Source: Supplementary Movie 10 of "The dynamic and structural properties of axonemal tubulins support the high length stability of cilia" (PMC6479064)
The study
The authors purify tubulin from axonemes, the microtubule cores of cilia, of the green alga Chlamydomonas reinhardtii. They let it assemble in a flow channel, without cells, and study how the microtubules behave over time.

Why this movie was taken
Most of their assays use label-free interference reflection microscopy; this one uses TIRF fluorescence microscopy, to look at the same kind of assay by another method. Axonemal tubulin is mixed with a little Alexa 488-labelled bovine brain tubulin (8% final) and GTP, at about 28 °C. By the methods, the stabilised seed, made of TAMRA-labelled bovine brain tubulin with GMPCPP and fixed to the coverslip, should be the red segment, and polymer containing the Alexa 488 tubulin should be green. One microtubule is shown in a single panel. The plus and minus ends are not labelled, and the tubulin concentration for this movie is not stated. There are 200 frames; the printed clock (min:s) runs from 00:00 to 16:35, about 5 s per frame. Scale bar 2 µm.

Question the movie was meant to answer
How do the length, rate of length change, brightness and shape of the polymer at each end of the seed vary over time?

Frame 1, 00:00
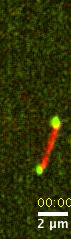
This is a single microtubule growing from purified parts, so whatever its ends do must come from tubulin, GTP and the stabilised template, without a cell's motors or regulators. The seed is TAMRA-labelled brain tubulin locked by GMPCPP, which hydrolyses very slowly, so it should persist while GTP-tubulin adds to both its ends. In microtubules generally, dimers join with GTP bound, and hydrolysis then leaves a strained GDP lattice held together by a GTP-rich cap; losing the cap triggers catastrophe, when protofilaments peel outward and the polymer shrinks back toward the seed. Plus ends usually grow faster than minus ends. The experiment asks how axonemal tubulin behaves in this cycle, with 8% Alexa 488 brain tubulin reporting where new polymer forms.

The seed, about 3 µm long, already carries Alexa 488 tubulin at both ends, so both have probably nucleated growth. Each extension is still a compact spot well under 1 µm long, partly widened by optical blur, and no filament reaches beyond it. One spot is larger and brighter, perhaps because that end has grown more, but a single frame cannot establish polarity or show whether either end is growing, paused or shrinking. Clustered labelled tubulin at the seed ends could also contribute to the compact signal.

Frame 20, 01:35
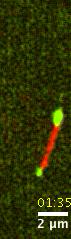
One end of the microtubule has moved from little net growth to steady elongation. For about the first 50 s, tubulin gain and loss at the brighter end nearly balanced, since its tip barely moved. From roughly 00:50 the Alexa 488 segment lengthened along the seed's axis by about 0.4-0.5 µm, near 0.6 µm/min, so GTP-tubulin was adding faster than it left. The delay could reflect a short, unstable extension that only later built a sufficient GTP cap, but this end's earlier history is unseen and changes below the optical blur would be missed.

The opposite end gained little: its spot dimmed and narrowed, then partly recovered, with at most 0.1 µm of outward shift. That could be minor subunit exchange or focus. The asymmetry makes the elongating end a plus-end candidate, though one growth episode cannot settle polarity. The GMPCPP seed kept its length, as expected of a stable template, and neither end shows a clear catastrophe.

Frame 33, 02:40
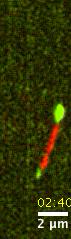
Net growth at the brighter end has slowed and turned uneven. Its tip barely advanced until about 02:20, so tubulin gain and loss were again nearly balanced, then moved out roughly 0.2-0.25 µm by 02:40, near the earlier 0.6-0.7 µm/min. A fluctuating GTP cap could produce such pauses. The bright Alexa 488 signal's seed-side edge also moved outward, so it lengthened less than its tip advanced. Dye fixed in a lattice cannot slide, but it can bleach: the oldest lattice, beside the seed, dims while fresh, unbleached tubulin joins at the tip. In other TIRF work, freshly added tubulin likewise outshines bleached lattice (PMC8713758). Tip advance is therefore the better measure of growth here than the length of the bright segment, although the polymer next to the seed could also lie farther from the surface.

The opposite extension thinned and nearly faded by 02:30, then partly recovered with its reach kept or slightly increased. That argues against complete shrinkage to the seed and irreversible bleaching alone; partial subunit loss and regain, or thin protofilaments swinging out of the TIRF field, could explain it. Neither end shows a clear catastrophe.

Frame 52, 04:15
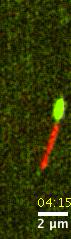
The microtubule's brighter end probably went through a brief, partial loss of polymer and then an abrupt regrowth. Until about 03:10 its tip held nearly level, with gain and loss close to balance. By 03:30 it ended in a dimmer, narrower extension, and by 03:40 that part was gone and the Alexa 488 segment had shortened by 0.3-0.4 µm. A thin, incomplete tip with a weakened GTP cap could shed subunits this way. The tip then crept back until 04:05 and jumped about 0.4 µm in the next 5 s, near 4-5 µm/min, far above its earlier rate, before holding level to 04:15. Because the segment also brightened and widened, part of that jump may be optical. If it is mostly added lattice, tubulin joined much faster than at an ordinary tip, perhaps along a few protofilaments that survived the loss but were too dim to see. If the shortening was a catastrophe, it was rescued before reaching the seed.

The opposite extension faded to a faint trace, flickering weakly just beyond the seed. Its net loss of labelled tubulin fits shortening or thinning, though bleaching or movement out of the TIRF field could contribute. The GMPCPP seed stayed intact.

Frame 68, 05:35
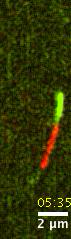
The microtubule's brighter end has resumed net growth at a modest rate, after a pause in which tubulin gain and loss nearly balanced. Its tip held within about 0.1 µm until 04:40, then advanced 0.4-0.5 µm by 05:35 in uneven steps, averaging about 0.5 µm/min. As the Alexa 488 segment narrowed, the tip kept most of its previous advance, so much of that jump was probably real regrowth. Bleaching of the label added in the jump could narrow the segment, as could an extension settling into line or clustered tubulin dispersing.

The segment is now slender and bends slightly away from the seed's axis, with dimmer labelled polymer linking it to the seed. This shows lattice still there, most simply the oldest and most bleached part of the extension.

At the opposite end, a faint trace vanished near 04:55, then reappeared and may reach about 1 µm beyond the seed. This could be a thin new extension, but it barely exceeds background.

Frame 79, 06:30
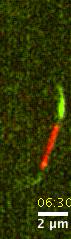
The microtubule's brighter end finishes a spell of slow growth and then begins to lose polymer just behind its tip. Its tip crept out about 0.3 µm by 06:30, near 0.3 µm/min. From 06:10, however, the outermost 0.5 µm or so of the Alexa 488 segment lost more than half its signal within 25 s, while the lattice nearer the seed kept its brightness. By 06:30 this outer part is a faint, curved filament ahead of a bright segment whose own end has drawn back toward the seed. Bleaching should dim the oldest lattice first, not the newest. The likelier reading is that some protofilaments are peeling off from the tip while others persist, although a flexible end bending away from the coverslip would dim similarly.

At the opposite end, a faint extension about 1 µm long repeatedly fades and returns at changing angles, now curving sideways. Regrowing it within 10 s would require about 6 µm/min, so something already assembled is probably swinging through the TIRF field. A complete microtubule this short would be too stiff to swing so widely, so a few thin protofilaments or a narrow sheet are likelier.

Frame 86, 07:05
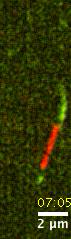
The microtubule's brighter end probably goes through a partial catastrophe: most of its polymer is lost from the tip toward the seed, but a thin remnant keeps the old length. The bright Alexa 488 segment draws back more than 1 µm between 06:30 and 06:55, chiefly in the last 15 s, near 4 µm/min. Along its former path a patchy, curved filament remains, with about a third to a half of the former signal, still reaching about 2.7 µm beyond the seed. A front moving from tip to seed fits protofilaments peeling away after cap loss, and bleaching would be gradual and strike the oldest lattice first. Protofilaments that stay behind would explain why reach and brightness separate. The extension lifting off the coverslip, tip first, could look similar, but the remnant keeping nearly the same path makes that less likely. The faint outer filament at 06:30 was probably the first part of this remnant.

At the opposite end, the faint curved outer stretch is lost from view by 06:35. From 06:50 a compact Alexa 488 spot persists about 0.7 µm beyond the seed, across a dim gap. It probably marks a piece of extension near the surface, shortened or with its outer part out of the TIRF field.

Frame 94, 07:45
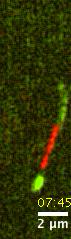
The long-quiet opposite end of the microtubule now takes on tubulin quickly, while the formerly brighter end keeps its thin remnant almost unchanged. The spot beyond the seed nearly vanished at 07:10, returned compact by 07:20, then brightened and stretched to about 1.2 µm by 07:45. Its outer edge moved out about 0.5 µm from 07:25 to 07:45, near 1.5 µm/min, into space where almost no signal had been. Brightening inflates an edge, so the rate is approximate, but lattice merely settling into the TIRF field would not be expected to outshine every other stretch. Fresh, unbleached tubulin joining along the thin extension that had flickered here is the simplest explanation; labelled oligomers gathering at the tip could add to it. The dim gap beside the seed persists, probably older or thinner lattice tethering the bright part.

At the other end, the faint curved filament and its tip spot stay patchy but hold their brightness and their reach, so the surviving protofilaments neither shrink nor rebuild a full lattice. That stability is unusual for a microtubule that has just lost its cap. Rapid addition at the opposite end also weakens my plus-end assignment.

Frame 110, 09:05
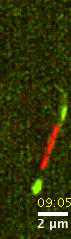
The long-quiet opposite extension is still growing, but slowly. Its bright Alexa 488 tip stays compact and strong while its outer edge creeps out about 0.2 µm over 80 s, near 0.15 µm/min. Keeping the reach it had at 07:45 suggests that the earlier jump was not only brightening. The seed-side edge of the bright part moves out as well, mostly after 08:50. Label fixed in a lattice cannot slide, but slow growth with steady bleaching makes the same pattern, because tubulin just added at the tip shines while older lattice behind it dims. Labelled oligomers or curled protofilaments held at the tip may contribute, though they are not required.

At the other end, the tubulin-rich part is now rebuilding from the seed. About 1 µm next to it brightens from 08:40, probably as tubulin joins the surviving protofilaments there. Beyond it, the outermost polymer and its tip spot fade between 08:25 and 08:40, yet a faint curved filament still reaches within about 0.2 µm of the old tip. The remnant has therefore lasted two minutes without retreating, with bleaching or bending explaining its dimming better than a second catastrophe.

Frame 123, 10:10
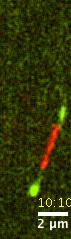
The opposite extension keeps advancing slowly, and a faint Alexa 488 filament now joins its bright tip to the seed. From 09:15 this filament flickers but recurs across the former gap, supporting my guess that poorly detected lattice tethers the bright part. The outer edge moves out about 0.2 µm in 65 s, near 0.2 µm/min, mostly in small steps comparable to the frame-to-frame variation. The bright part stretches toward the seed until about 09:40, then becomes a rounded knob with a thin tail. Net addition of fresh tubulin at the tip, with bleaching behind it, would give this shape; labelled oligomers or curled protofilaments at the tip could sharpen it.

At the other end, the thin remnant is hard to see in single frames but has not clearly shortened. Continuous bright signal stops about 1.2 µm beyond the seed, where lattice is being rebuilt, and an apparent loss of 0.4 µm around 10:00-10:10 is no more than faint flecks crossing the detection limit. Taken over several frames together, a dim curved filament still extends to about 2.5 µm, with its outermost part hooked to one side. So a second catastrophe is unlikely: a bright lattice near the seed and a thin, persistent set of protofilaments beyond it now coexist.

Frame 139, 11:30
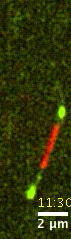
The microtubule's formerly brighter end is rebuilding lattice close to the seed without yet extending it. The bright segment's outer edge holds within roughly 0.1 µm at 1.2 µm for 80 s, while its Alexa 488 signal rises by about half and condenses by 11:30 into a compact knob. Beyond that edge the thin, curved remnant still reaches about 2.5 µm, too dim to follow in single frames but clear over several together. It has now lasted more than four minutes since most of the polymer was lost, so the surviving protofilaments are far more stable than a bare GDP lattice should be. Tubulin therefore seems to be thickening or renewing the stub, or gathering there as oligomers, rather than adding at the remnant's far tip. The dim stretch beside the seed is probably older, bleached lattice, though lifting could mimic this.

At the opposite end, the bright tip narrows while its edge nearly holds until 11:05, then enlarges as the edge advances about 0.2 µm. The tail linking it to the seed is more continuous, strengthening the case for a lattice tether. Slow, stepwise tubulin addition is likely, but cluster rearrangement could contribute.

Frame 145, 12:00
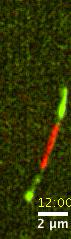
The microtubule's formerly brighter end has suddenly entered a phase of very fast growth. Its knob holds until 11:50, with faint signal ahead of it, then the bright Alexa 488 segment reaches out about 1.2 µm in 10 s, from 1.2 to 2.4 µm beyond the seed. That is near 7 µm/min, over ten times its usual 0.5 µm/min, and the front moves in similar steps from frame to frame. It runs over the ground held by the thin, curved remnant, which was still detectable until about 11:35. Protofilaments already in place could act as a template: tubulin added beside them gains lateral contacts along their whole length instead of waiting at a single tip. The new stretch is also far brighter than the remnant, which favours fresh, unbleached tubulin over the same thin lattice returning to the TIRF field. A full lattice hidden above the surface and dropping progressively onto it would look similar, so this stays probable rather than proven.

At the opposite end, the bright tip shrinks into a small round spot while its outer edge gains only 0.1-0.2 µm, and the tail still links it to the seed. Some labelled tubulin probably left or spread along the lattice without tip shortening, which favours a loosely held cluster over simple depolymerisation.

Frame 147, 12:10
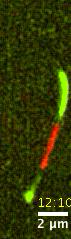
The formerly brighter end keeps growing at its exceptional rate and now reaches farther than at any earlier time. Its tip advances about 0.6 µm in each 5 s step, taking its reach along the curve from roughly 2.4 to 3.6 µm. That is still near 7 µm/min, so the 12:00 jump was the start of a sustained event. The tip has passed the last reach I could detect for the thin remnant, so template-guided filling explains the start better than the whole. Either the surviving protofilaments extended farther than could be seen, curled away from the surface, or a new set is itself elongating fast.

The Alexa 488 stretch also brightens and widens, as expected if more protofilaments fill in behind the front, and it bows through about 40° along its length. Complete microtubules are too stiff for thermal motion to do this, so an open sheet or an incomplete lattice that keeps the remnant's curvature is plausible, unless surface contacts force the bend. Near the seed the bow follows the old filament's path, while farther out it runs straighter than the hooked remnant did.

At the opposite end, the tip barely moves while its cluster enlarges slightly, so this rapid extension is confined to one end.

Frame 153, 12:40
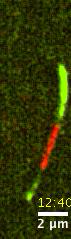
The burst at the formerly brighter end is giving way to a near balance between tubulin gain and loss. Its tip advances about 0.3-0.4 µm in the first 10 s, near 2 µm/min, then stays within roughly 0.15 µm until 12:40. If tubulin was filling in along existing protofilaments, most of that template may now be used up, leaving only ordinary, slower addition at the tip.

The Alexa 488 stretch remains intense while its bow relaxes by about a quarter to a third, which explains little of the tip advance. In other microtubules, curved open sheets straighten as they close into tubes, so closure is possible here, but release of a surface contact would do the same.

At the opposite end, the cluster steadily dims and shrinks around a nearly fixed centre, and its outer edge recedes by only 0.1-0.2 µm, partly because dimming narrows the blur. The tail to the seed persists, though patchier. Loss of loosely held labelled tubulin or outer protofilaments fits better than catastrophe, though the tip lifting from the surface remains possible.

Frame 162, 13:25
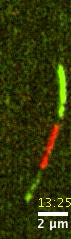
The microtubule's formerly brighter end has settled into a pause, with tubulin gain and loss nearly balanced. Its tip stays within about 0.1 µm for 45 s, whereas its usual 0.5 µm/min would have added nearly 0.4 µm, so the burst has ended without triggering catastrophe. The Alexa 488 stretch narrows modestly, most clearly toward the tip. A closing sheet would change by only tens of nanometres, below the optical blur, so narrowing more likely means dimming, through bleaching or loss of loosely held labelled tubulin or extra protofilaments. The bow barely relaxes further, which gives no support for continued tube closure; a surface contact or a stable, curved lattice could hold it.

At the opposite end, the cluster fades by 13:10 and partly recovers, while its outer edge keeps its reach or gains at most 0.1 µm. The tail to the seed becomes more continuous, so labelled tubulin is now less concentrated at the tip. This again fits cluster loss or rearrangement on a persisting lattice better than end-on shrinkage.

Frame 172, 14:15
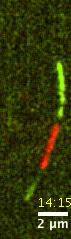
The microtubule's formerly brighter end stays close to balance between tubulin gain and loss, with a small excursion rather than renewed rapid growth. Its tip creeps out about 0.2-0.3 µm by 14:00, near its usual modest rate, then gives back roughly 0.1 µm by 14:15. Part of that retreat may be dimming, because the Alexa 488 stretch thins over the same period and becomes patchier toward the seed. Loss of loosely held labelled tubulin or extra protofilaments probably contributes, since bleaching alone should not create patches. The bow persists, again without evidence of tube closure.

At the opposite end, labelled tubulin spreads out of the tip cluster. The stretch behind it brightens by 13:35 and remains strong to 13:50, briefly resolving into two spots, then the whole extension dims into a slender filament of more even brightness. Its outer edge recedes by only 0.1-0.2 µm, so detachment or rearrangement of clustered tubulin fits better than catastrophe. The lattice beside the seed fades again, perhaps by lifting from the coverslip.

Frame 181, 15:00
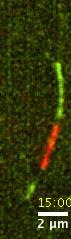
The microtubule's formerly brighter end remains paused, with tubulin gain and loss nearly balanced: its tip stays within about 0.1 µm of its 14:15 reach for 45 s. In dynamic microtubules generally, an end that stops adding GTP-tubulin tends to lose its cap within seconds and shrink. This one has gained little since 12:40 without catastrophe, so slow exchange may be renewing its cap, or surface contacts may be holding the lattice.

The Alexa 488 stretch gradually thins and becomes more even along its length. Bleaching of a lattice that is no longer being renewed may therefore contribute more than the patches at 14:15 suggested, alongside loss of loosely held tubulin or extra protofilaments. Its bow persists.

At the opposite end, the outer polymer nearly vanishes at 14:30, returns by 14:40, then weakens again by 15:00, while a brighter patch remains behind it. Such reversals without lasting loss of reach fit movement through the TIRF field or label rearrangement better than sustained depolymerisation.

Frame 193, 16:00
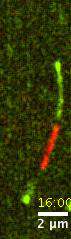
The opposite extension has rebuilt a compact Alexa 488 cluster at its tip, so the fading since about 13:50 was not lasting tip loss. The cluster reappears by 15:10, too fast to separate labelled tubulin gathering there from a tip settling into the TIRF field. Its later, fairly steady brightening and enlargement, while the tail stays dim, favours real accumulation, perhaps as oligomers or curled protofilaments. Its centre also creeps out by 0.15-0.2 µm between 15:10 and 16:00, near the earlier 0.2 µm/min. Because a centre is less affected by brightening than an edge, slow net tubulin addition is likely, though cluster rearrangement could shift it.

The formerly brighter end stays paused, its tip holding within about 0.1-0.2 µm and its bow persisting. The stretch behind thins and dims, leaving the tip as a small, relatively bright knob. Uniform bleaching of a static lattice would not spare the tip, so fresher or clustered labelled tubulin probably remains there, consistent with slow exchange, although the tip lying closer to the coverslip could contribute. Neither end shows catastrophe.

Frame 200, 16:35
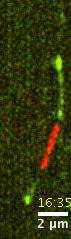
The microtubule's formerly brighter end resumes net growth after its long pause. Its tip holds until about 16:10, then advances 0.3-0.35 µm by 16:35, most clearly after 16:25. The tip knob brightens and lengthens, inflating its edge, but its centre also moves out by nearly 0.2 µm, which together suggest roughly 0.4-0.8 µm/min, near its usual rate. Tubulin addition is therefore likely, with clustered oligomers or curled protofilaments perhaps carried outward. It also shows that the end stayed capable of growth through minutes of near balance. The bow relaxes slightly, too little to explain the advance.

At the opposite end, the cluster shrinks and dims, mainly after 16:10, while its outer reach barely changes. The accumulation I favoured at 16:00 was therefore transient, fitting detachment of loosely held labelled tubulin or lifting from the surface better than catastrophe.

The seed remains intact, and neither end visibly depolymerised back to it during this movie. The longer, faster end remains the plus-end candidate, without proof.

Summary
The GMPCPP seed templates growth at both ends of one microtubule. GTP-tubulin adds there, and hydrolysis normally leaves a less stable GDP lattice behind a protective cap. At one end, the Alexa 488 extension went from about 0.7 to 2.7 µm by 06:30, in bouts near 0.5 µm/min separated by pauses, with a partial loss and abrupt regrowth between 03:30 and 04:10. From 06:10 to 06:55 most of its polymer was lost from the tip toward the seed, but a thin, curved remnant kept nearly the full reach for almost five minutes. Bright lattice rebuilt near the seed, out to 1.2 µm, and at 11:50 a fast growth phase began over the remnant's ground, reaching 3.6 µm by 12:10 and about 4 µm by 12:40. The tip then paused for over 3 minutes and resumed modest growth after 16:10, reaching about 4.7 µm.

The opposite end first carried a faint, flickering extension. From 07:25 it lengthened about 0.5 µm in 20 s, then its bright tip crept outward at 0.15-0.2 µm/min, dispersed and partly re-formed, reaching about 2.5 µm. The seed persisted, and neither extension visibly shrank back to it.

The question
The movie answers this partly. Both ends lengthened overall, averaging roughly 0.24 and 0.13 µm/min (00:00 against 16:35), but unevenly: near balance, modest growth, losses (03:40, 06:10-06:55) and one burst near 7 µm/min (11:50-12:10). Brightness varied independently of length. Older lattice dimmed over about two to three minutes, mostly by bleaching, so compact bright tips that move outward can simply be the newest tubulin; the dimming at 06:10-06:55 was different, because it was fast and began with the newest lattice. The brightest signal is clipped, so real differences are larger than they look. Shape changed between compact knobs (11:30, 16:00), faint curved filaments (07:05-11:30) and a bright bow (12:10-13:25). Visible length is not always the length of complete microtubule, because thin remnants or lattice outside the TIRF field are easily missed. One microtubule without marked polarity gives no catastrophe frequency and no secure plus-end assignment.

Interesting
1. Catastrophe may be incomplete. The loss at 06:10-06:55 left a filament with about a third to a half of the signal, which kept its curved path and most of its reach until about 11:35. Axonemal protofilaments may hold together without a full tube. I am moderately confident; tip-first lifting from the coverslip is the main alternative. Cryo-electron tomography of tips, or TIRF alongside interference reflection, could test it.

2. The burst began over the remnant's ground (11:50-12:00), at over ten times the usual rate and with fresh, bright label. Surviving protofilaments probably served as a template for rapid side-by-side addition, although the tip then passed their last visible reach. Abrupt advances also occur in the label-free companion movies, which argues against a purely TIRF effect. Confidence is moderate; adding a second tubulin colour before a burst would show whether the new stretch is newly assembled.

3. One tip nearly stalled from 12:40 to 16:10 without catastrophe, then grew, and labelled tubulin at the opposite tip faded faster than bleaching (12:15-12:40, 16:05-16:35) with little change in reach. Axonemal tubulin may tolerate a weak cap and hold some tubulin loosely at its tips, or surface contacts and height changes may be responsible. Confidence is low from one case; tubulin washout, less adhesive surfaces and a brain-tubulin comparison would test this.

